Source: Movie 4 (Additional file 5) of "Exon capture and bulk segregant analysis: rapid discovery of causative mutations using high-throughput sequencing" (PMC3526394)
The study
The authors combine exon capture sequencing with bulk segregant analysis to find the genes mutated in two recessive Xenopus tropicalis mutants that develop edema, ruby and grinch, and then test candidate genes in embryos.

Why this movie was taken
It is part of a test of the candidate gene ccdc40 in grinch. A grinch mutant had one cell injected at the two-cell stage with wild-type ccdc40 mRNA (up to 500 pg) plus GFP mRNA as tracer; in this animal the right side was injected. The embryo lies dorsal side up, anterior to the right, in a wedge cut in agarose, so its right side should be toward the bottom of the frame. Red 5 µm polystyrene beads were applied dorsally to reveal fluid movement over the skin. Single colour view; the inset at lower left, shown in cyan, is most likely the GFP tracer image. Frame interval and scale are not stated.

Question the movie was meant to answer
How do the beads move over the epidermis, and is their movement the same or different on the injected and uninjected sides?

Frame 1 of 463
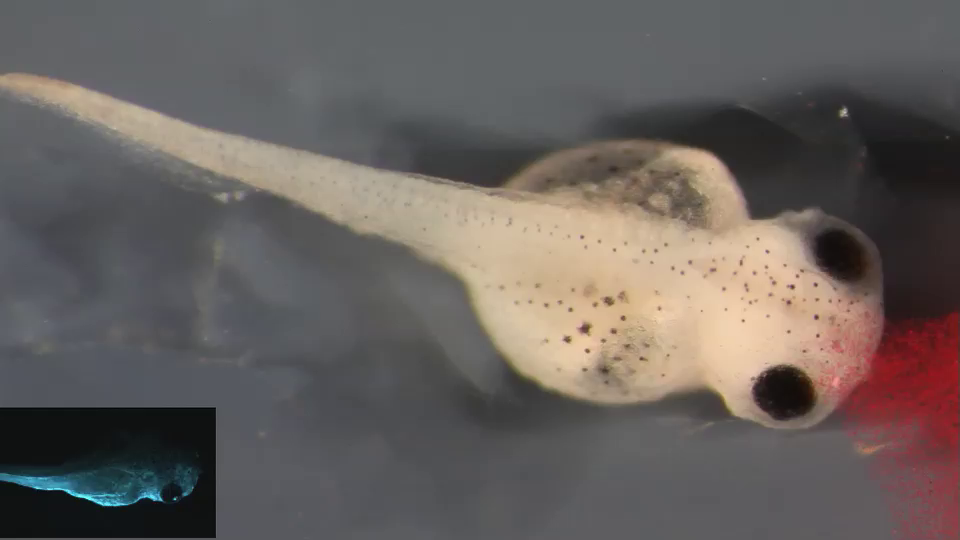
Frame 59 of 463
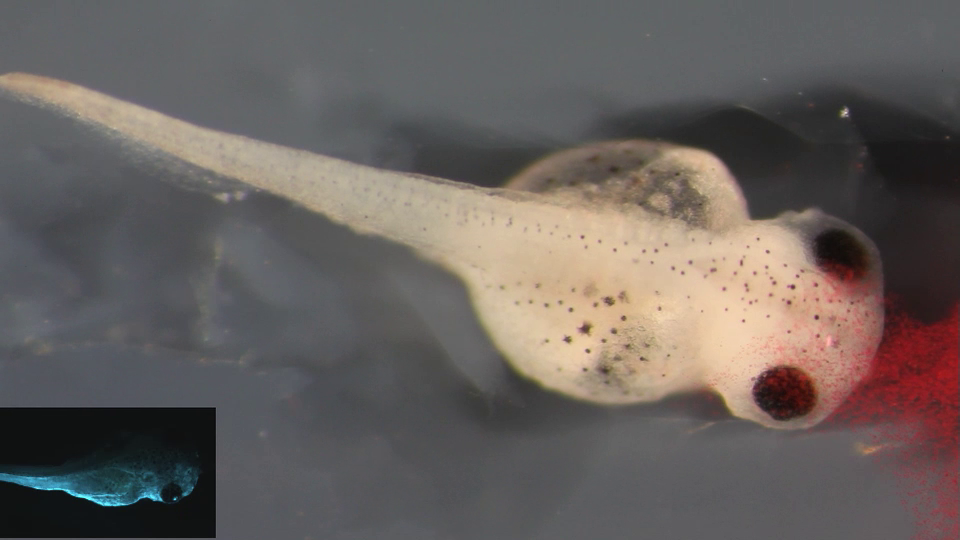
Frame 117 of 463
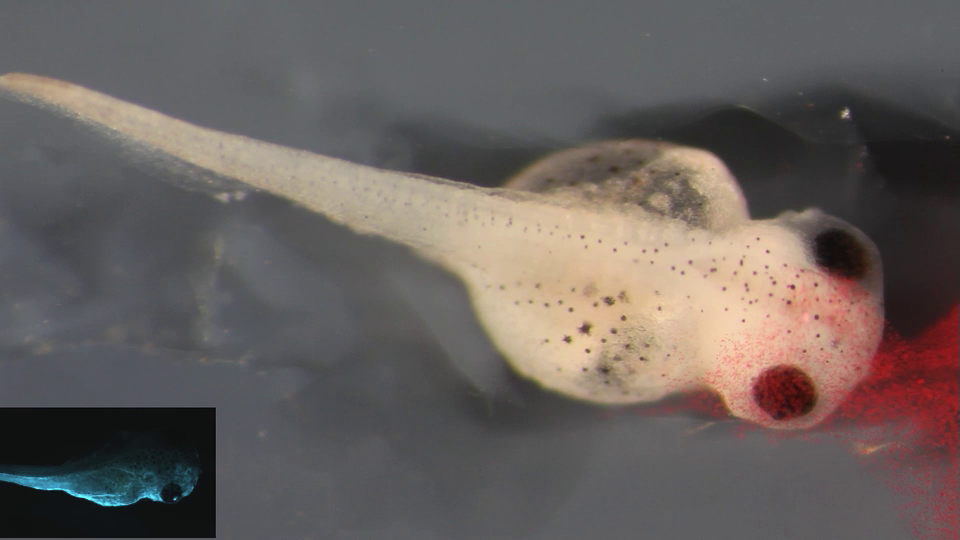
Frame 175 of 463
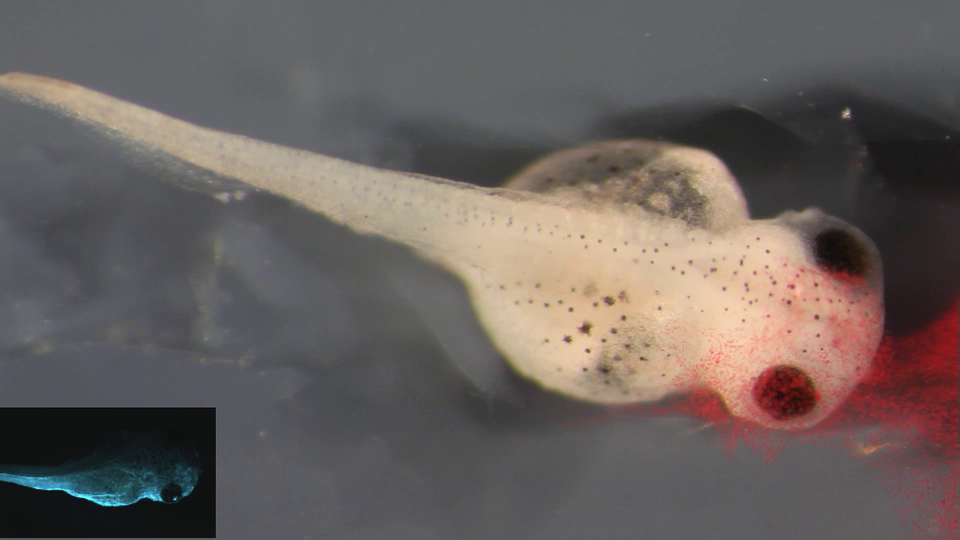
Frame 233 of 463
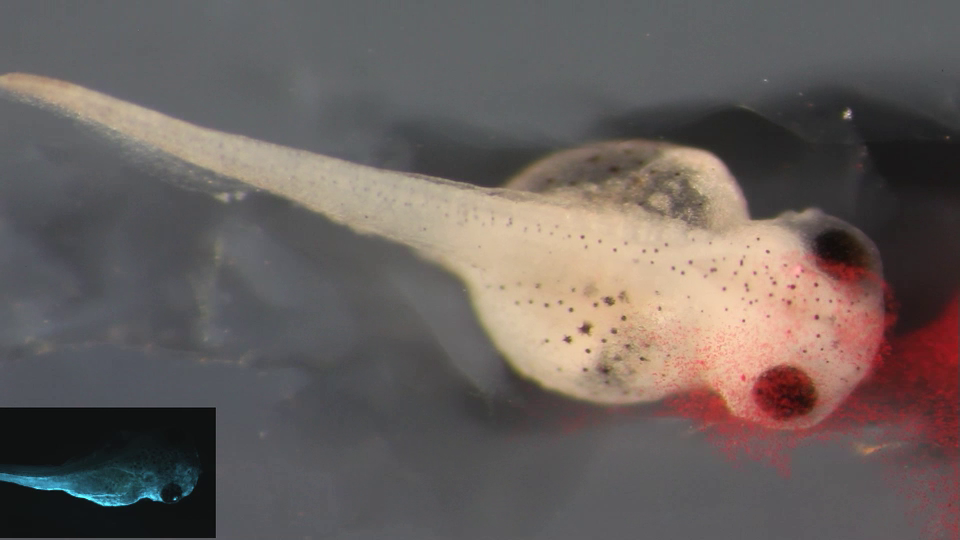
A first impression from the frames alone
A tracer on the mutant half makes a U-turn: tailward, then sideways to the left, then toward the snout. The frames show the aggregate moving back and leftward from frame 1 to about 212-233. It nearly stalls at the left eye, then creeps forward by roughly 0.4 eye diameter by frame 463, interrupted by the swing near frame 317. Immotile skin beside a rescued pump would be expected to show drift toward the pump or no movement. A near-180-degree turn is inferred to be a slow eddy: tailward flow on the right, leftward crossing, and forward return over skin that cannot drive its own flow. If so, a mosaic ciliated epithelium imposes reversed flow on its non-pumping half, and 'no flow' on the control side is really 'borrowed, reversed flow'. Weak misdirected beating on the left is the main alternative.

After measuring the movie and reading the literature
Beads loop over a tadpole's unrepaired head side
In one tadpole whose skin cilia were restored on the right side only, beads over the unrepaired left side of the head drifted sideways and then slowly forward in a loop, most likely as passive return flow from the working side, but the one mirror-injected animal did not show the forward part.

The skin of a frog tadpole normally sweeps water tailward. In this grinch mutant, with wild-type ccdc40 restored on its right, the first reader saw a bright clump travel back, across to the left, and then toward the snout.

What failed or could not be tested comes first. The one mirror-injected animal shows no forward limb: ahead of its snout water is drawn to the working side, but beads beside its mutant side creep tailward. That animal is tilted and sparsely seeded, so this is weak evidence, but it counts against a general rule. Left-side cilia and bead height cannot be seen. So any claim here rests on one animal.

In that animal the path is real. The clump moves about 48 px tailward and 105 px leftward, then recovers 22-27 px headward, while skin and agarose stay fixed. Fine beads share it: tailward over the right eye, leftward over the head, slowly forward near the left eye, and back into the inflow at the snout. A ring through them rotates one way at 24/24 points in three of four segments, though its centre was chosen to fit.

Two details need correcting. The swing near frame 317 is bath-wide: right eye, right flank and far corner sway together about every 25 frames. And the forward limb is weak. It is roughly 0.1-0.2 px/frame against 0.95 in the inflow; at the left eye it is not separable from zero at short lag and is inconclusive in the last third, although the clump and the bead front do advance.

The best account is return flow beside a one-sided jet. Beads before an uninjected mutant barely move and wild-type flow runs tailward, so the loop goes with one working side. Outside the body on the rescued flank, the bead plume also spreads outward and its tip turns forward overall, which would need no skin at all; but this appears only in the second half, and the plume base moves tailward. The cause is therefore inferred. Ambient sway and drift, or weak left-side cilia, remain possible.

The paper reports rescue only on the injected side in 51 of 55 mutants, with nothing on the other side's flow paths; Figure 4c does not show this animal. Supplement pages were searched as text only. Flow over non-ciliated cells is known in frog skin, and swirls in airway cultures. What is left is a single, unreported case of expected hydrodynamics, with one caution: bead drift on an uninjected side need not reflect that side's own cilia. More right- and left-injected animals with near-skin focus would decide it.

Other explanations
1) Bath-wide sway plus slow ambient drift makes the late forward motion (about 22%). FOR: sway up to about 2 px/frame, shared across the frame, far larger than the 0.1-0.2 px/frame drift; left-eye mean within about 1.3 SE of zero; a floating particle in the uninjected mutant also drifts about 40 px tailward and back. AGAINST: far lower-right beads average vx -0.04 +/- 0.03 in the same frames, so no net forward bath drift is seen there; limb directions form a loop in successive segments. It explains the frame-317 swing fully and the leftward crossing poorly.
2) Weak or misdirected cilia on the mutant left, or leakage of mRNA across the midline (about 10%). FOR: the paper describes fewer, shorter, abnormal cilia and 'reduced' flow, not absence. AGAINST: uninjected mutant beads hardly move. Cilia are not resolved, so not excluded.
3) Spreading or settling of the bead drop (about 3%): could push beads outward but not turn them back into the inflow.
4) Stage drift, splice or lost tracking: rejected.

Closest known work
Nearest opened: PMC7616087 (passages), Fluid Mechanics of Mosaic Ciliated Tissues, Xenopus skin: ciliated cells are active vortices and drive shear flow over nonciliated cells. Same: silent cells get flow from ciliated neighbours. Differs: cell scale, no half-mutant animal, and no animal-scale return flow in the passages read.
PMC5799192 (passages opened): swirls from 10 um to the whole chamber on bronchial cultures; there they follow circular order of the beating cilia, not one-sided loss.
PMC12779159 (passages opened): simulated patchy cilia give swirls that trap particles, at 100 um scale.
PMC6168554 (passages opened): one-sided fam183a knockdown in Xenopus with the uninjected side as control; no reversed flow in the passages read.
PMC7200650 (not opened, abstract only): coral cilia make vortices.
Left as new: a whole-head loop over the silent half of one one-sided rescue, in an assay that uses that half as its control.

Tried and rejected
Measurements against the reading: no forward limb in the left-injected movie (vx -0.04 to -0.20 in the boxes beside its mutant side and ahead of it), though that animal is tilted and few beads lie over its mutant head; left-eye forward motion inconclusive in frames 346-463 and not separable from zero over 231-463 at short lag; medial box backward at lag 12 in 231-345; right-flank plume forward only in the second half, its base tailward; only 57% of boxes left of the snout have forward vx; sway exceeds the drift.
Rejected or unused: stage drift and splices; shuffled null shows no ring. Debris track in the uninjected mutant: y jumps near frames 91-151 look like lost lock and the stage shifts after about frame 165, so only the rough x excursion, visible too in a check, is used. Regression against other boxes has uninterpretable intercepts (the left-eye one is -0.03) and was not used for drift. Streak images do not decide bead height.

